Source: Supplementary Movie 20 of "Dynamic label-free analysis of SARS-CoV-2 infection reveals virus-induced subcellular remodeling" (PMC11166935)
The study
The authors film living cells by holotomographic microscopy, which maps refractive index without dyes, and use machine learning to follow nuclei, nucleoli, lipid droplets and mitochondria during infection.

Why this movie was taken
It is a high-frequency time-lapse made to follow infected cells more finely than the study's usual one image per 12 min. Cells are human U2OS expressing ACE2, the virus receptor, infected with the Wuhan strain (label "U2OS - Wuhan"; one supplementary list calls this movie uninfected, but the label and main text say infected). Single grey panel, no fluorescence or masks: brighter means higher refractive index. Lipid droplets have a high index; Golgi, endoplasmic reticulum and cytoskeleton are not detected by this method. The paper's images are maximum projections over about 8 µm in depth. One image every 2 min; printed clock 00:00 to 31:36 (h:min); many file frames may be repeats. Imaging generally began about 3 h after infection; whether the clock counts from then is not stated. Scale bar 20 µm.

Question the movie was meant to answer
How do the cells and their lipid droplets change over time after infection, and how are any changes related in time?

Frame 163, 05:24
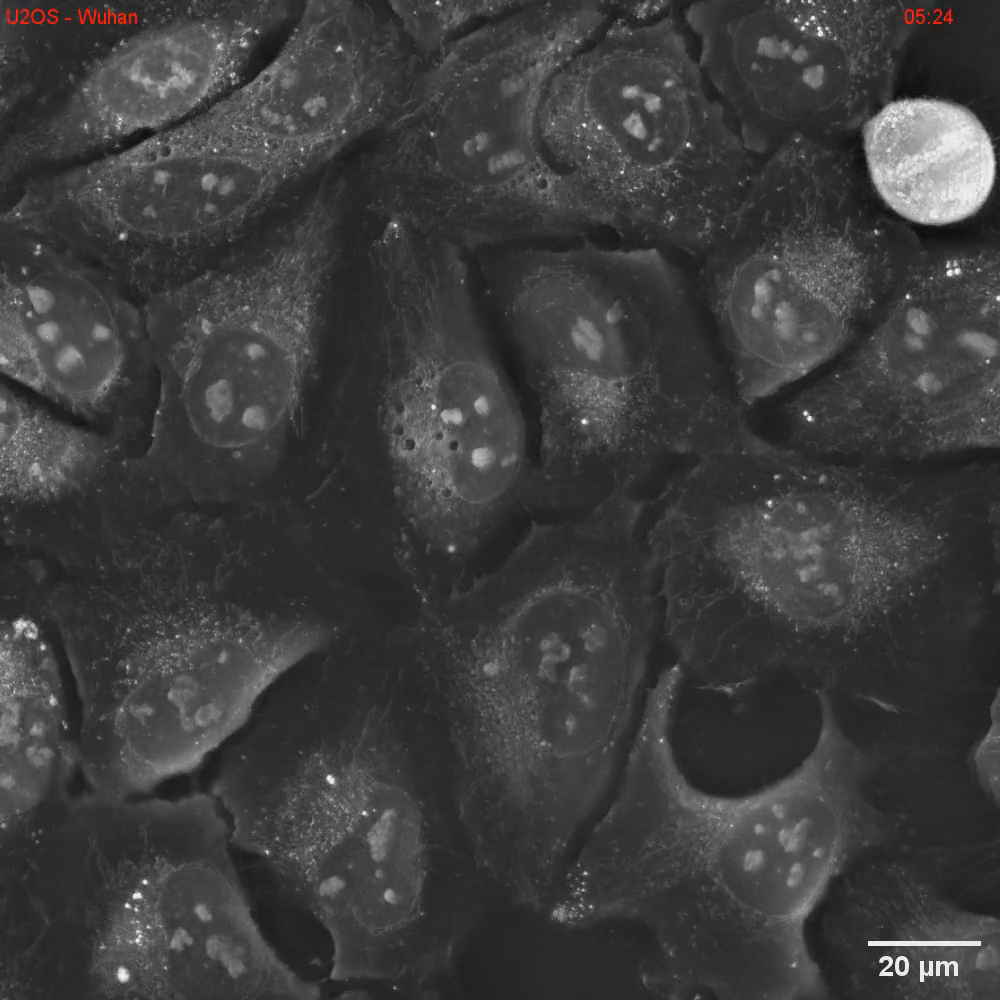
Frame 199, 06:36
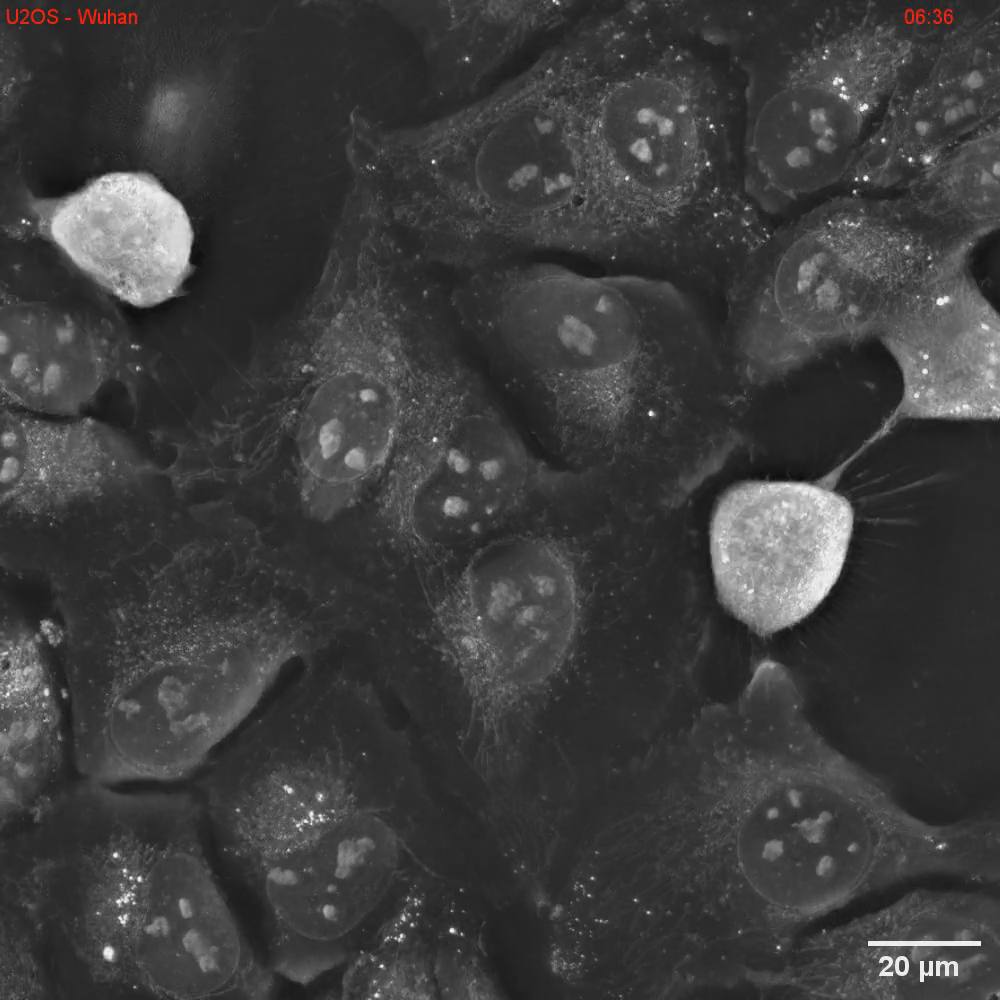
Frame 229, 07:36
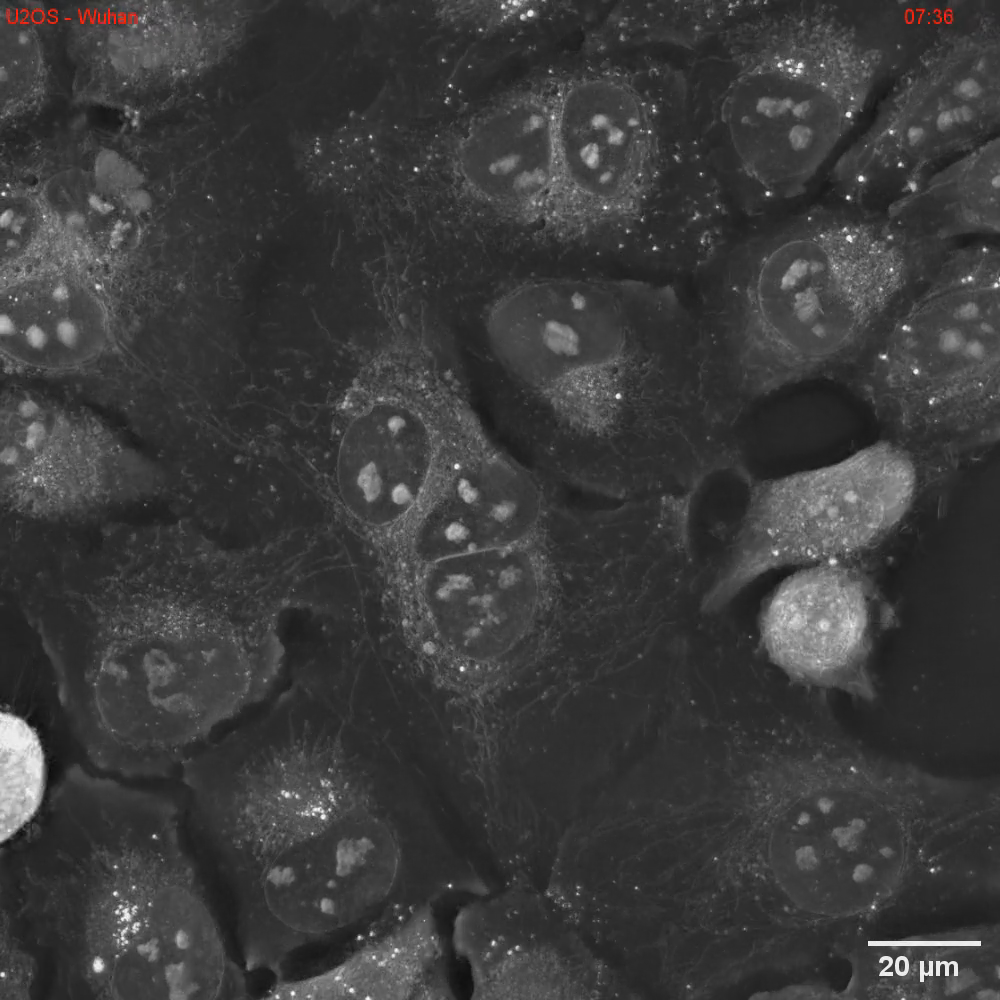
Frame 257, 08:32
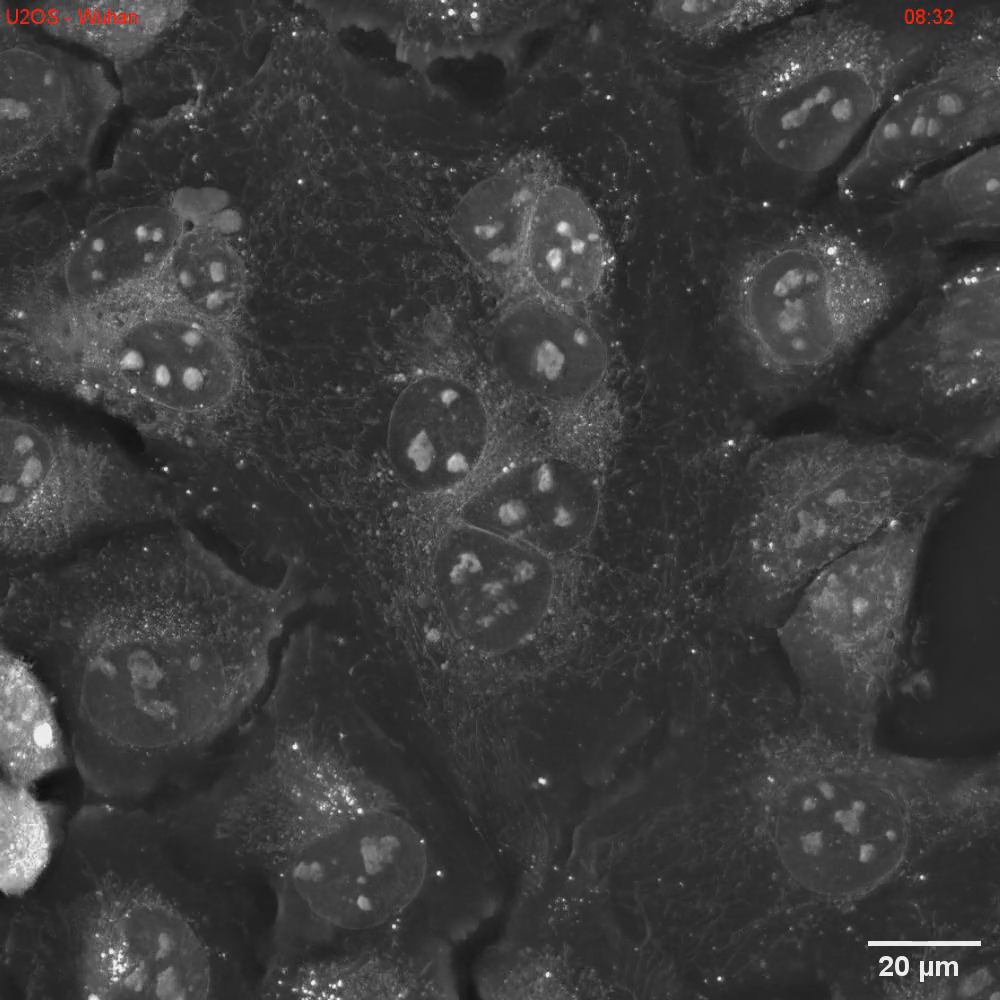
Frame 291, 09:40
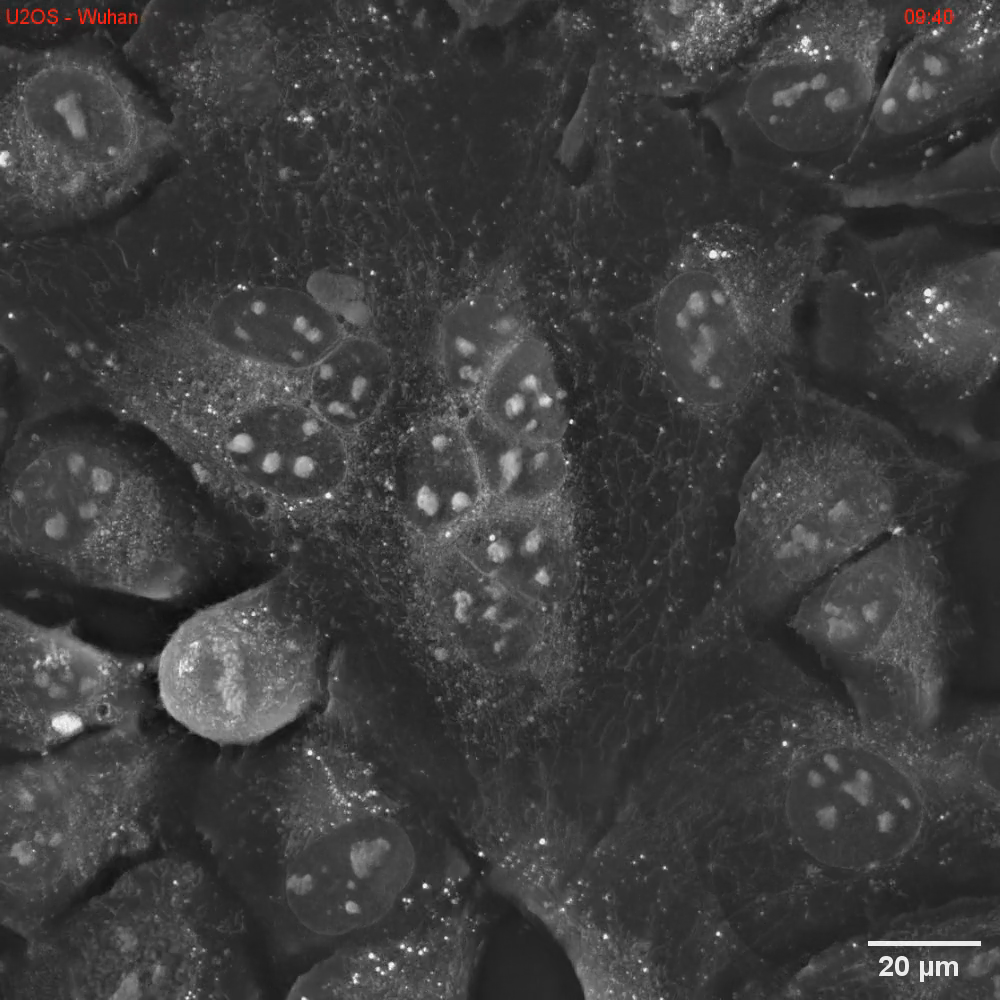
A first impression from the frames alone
An unfused cell gains a droplet cluster hours before it fuses and before the field-wide droplet rise. Seen: this cell shows only one or two very bright dots beside its nucleus in the samples up to 05:24. By 06:16–07:12 it has a compact cluster of roughly ten or more, while it still has one nucleus and visible margins. The cluster then persists, with no obvious further growth, until the cell loses its margin near 12:40. The droplets stay behind as the nucleus is hauled into the syncytium. This qualifies my summary that fusion comes first and the droplet rise from about 10:28: that order holds for the field, but in this cell droplets precede its own fusion. Inference: droplet gain may be a cell-autonomous infection step that does not need fusion. Ordinary cell-cycle or stress variation, or dispersed droplets moving together, could also explain it.

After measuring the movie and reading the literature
Unfused cell gains fat droplets before fusing
In a virus-exposed dish, one still-separate cell gained a patch of bright, fat-droplet-like dots beside its nucleus in about an hour, some six hours before it fused, but uninfected cells carry such patches about as often in the first ten hours, so virus need not be the cause.

The infection reading fails its most direct available test. Around isolated nuclei in the first ten hours, patches of at least ten droplets occur in 5 of 85 cell-hours in two infected movies and 10 of 212 in three uninfected ones; at similar nuclear size the rates are 4/18 against 10/50. The measure does find the known late effect (19/32 against 4/565 at 20-36 h). No infection reporter, fusion block or 3D stack is available.

The observation itself is real, in one cell. A single-nucleus cell at lower left carries one very bright dot and a few dim ones until 06:04. Within an hour its bright spots rise from 2-6 to 14-18 and the total spot signal roughly doubles. Faint puncta already beside the nucleus brighten there, while the surrounding ring stays nearly empty: growth in place more than gathering. Spots in the rest of the field do not jump, so neither global refocusing nor display scaling made it. The cell keeps dark margins to about 12:04, loses its upper margin by about 12:32, and its nucleus is then drawn into the syncytium while the droplets stay behind: a lead of about six hours.

Two details need correcting. The patch grows further, slowly, until about 11:40. The field-wide rise begins near 07:00-09:00, not 10:28, nearer to the authors' 8h20 in Fig 7A. The focal step therefore leads the field by about an hour and falls beside the first fusion in the field.

Some evidence goes the other way. At least four other unfused cells in this movie show patches by 10:20, by eye; I have no denominator. Pooled 10-20 h counts lean to infected cells (3/66 against 3/246), and the early mock patches come from one movie and few cells. But one mock cell gains a comparable patch around 22:00.

So it is seen that fusion is not needed for the droplets in this cell; it is untested whether infection caused them. The paper says syncytium formation is 'generally followed' by droplet growth, shows droplet mass varying among mock cells, and ties perinuclear droplets to viral markers at 24 h (25/25, 0/21), with apparently single-nucleus positive cells in Supplementary Fig 8. PMC7773323 reports droplet gain in other infected cell types. What is left as new is the timing in one cell.

I commit to ordinary droplet formation, about 65%, with an early infection response at about 25%.

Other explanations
(1) Early cell-autonomous infection step independent of fusion (about 25%). For: several unfused cells with patches; Fig 5D links perinuclear droplets to dsRNA and NSP3 (25/25 versus 0/21, at 24 h); Supplementary Fig 8 shows apparently single-nucleus cells positive for both; Syncytin-1 fusion alone gives no droplet growth. Against: no excess at 0-10 h; a patch arises in a mock cell; no reporter.
(2) Field-wide medium, density or stress response (about 5%). For: clustered onset in neighbours. Against: other cells in the field stay without a patch.
(3) Relocation of dispersed droplets or entry into the projected depth (about 4%). For: 2D projection; a few dots converge at 06:04-06:16. Against: ring count flat, faint puncta brighten in place, signal doubles.
(4) Already fused (about 1%). Against: margin gaps to f363.
Cutting across all: the dots could be non-lipid high-index granules.

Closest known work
PMC11166935 (opened; source, nearest): same movie; fusion then LD growth for the syncytium; LD as infection marker at 24 h, including apparently single-nucleus positive cells; variable LD in mock. New here: only the timing in one unfused cell, LD step about 6 h before its own fusion. PMC7773323 (opened, passages): SARS-CoV-2 raises LD in monocytes at 24 h and in A549 and endothelial cells at 48 h; fixed endpoints, no fusion timing. PMC12671888 (abstract only): ORF3a targets LDs to replication organelles; a lead only. PMC2663816 (abstract opening only): LD heterogeneity in clonal 3T3-L1 adipogenesis.

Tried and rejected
Focus or display change: rejected, rest of field flat during the step. Repeated frames, saturation: rejected. Inflow of droplets: not supported. An infection-specific early frequency: tested, not found at 0-10 h. First field-count script returned nothing, rerun as a check. The focal ROI after 13:48 is not interpretable, as the hand track ends there. The earlier 10-µm count for Movie 10 failed (scale bar misread as 7 px) and was replaced by nucleus-scaled counts. Mock and main thresholds were matched in pixel size only, with similar nuclear grey levels, not calibrated refractive index. Searches for live single-cell LD timing relative to fusion found none; weak evidence of absence.

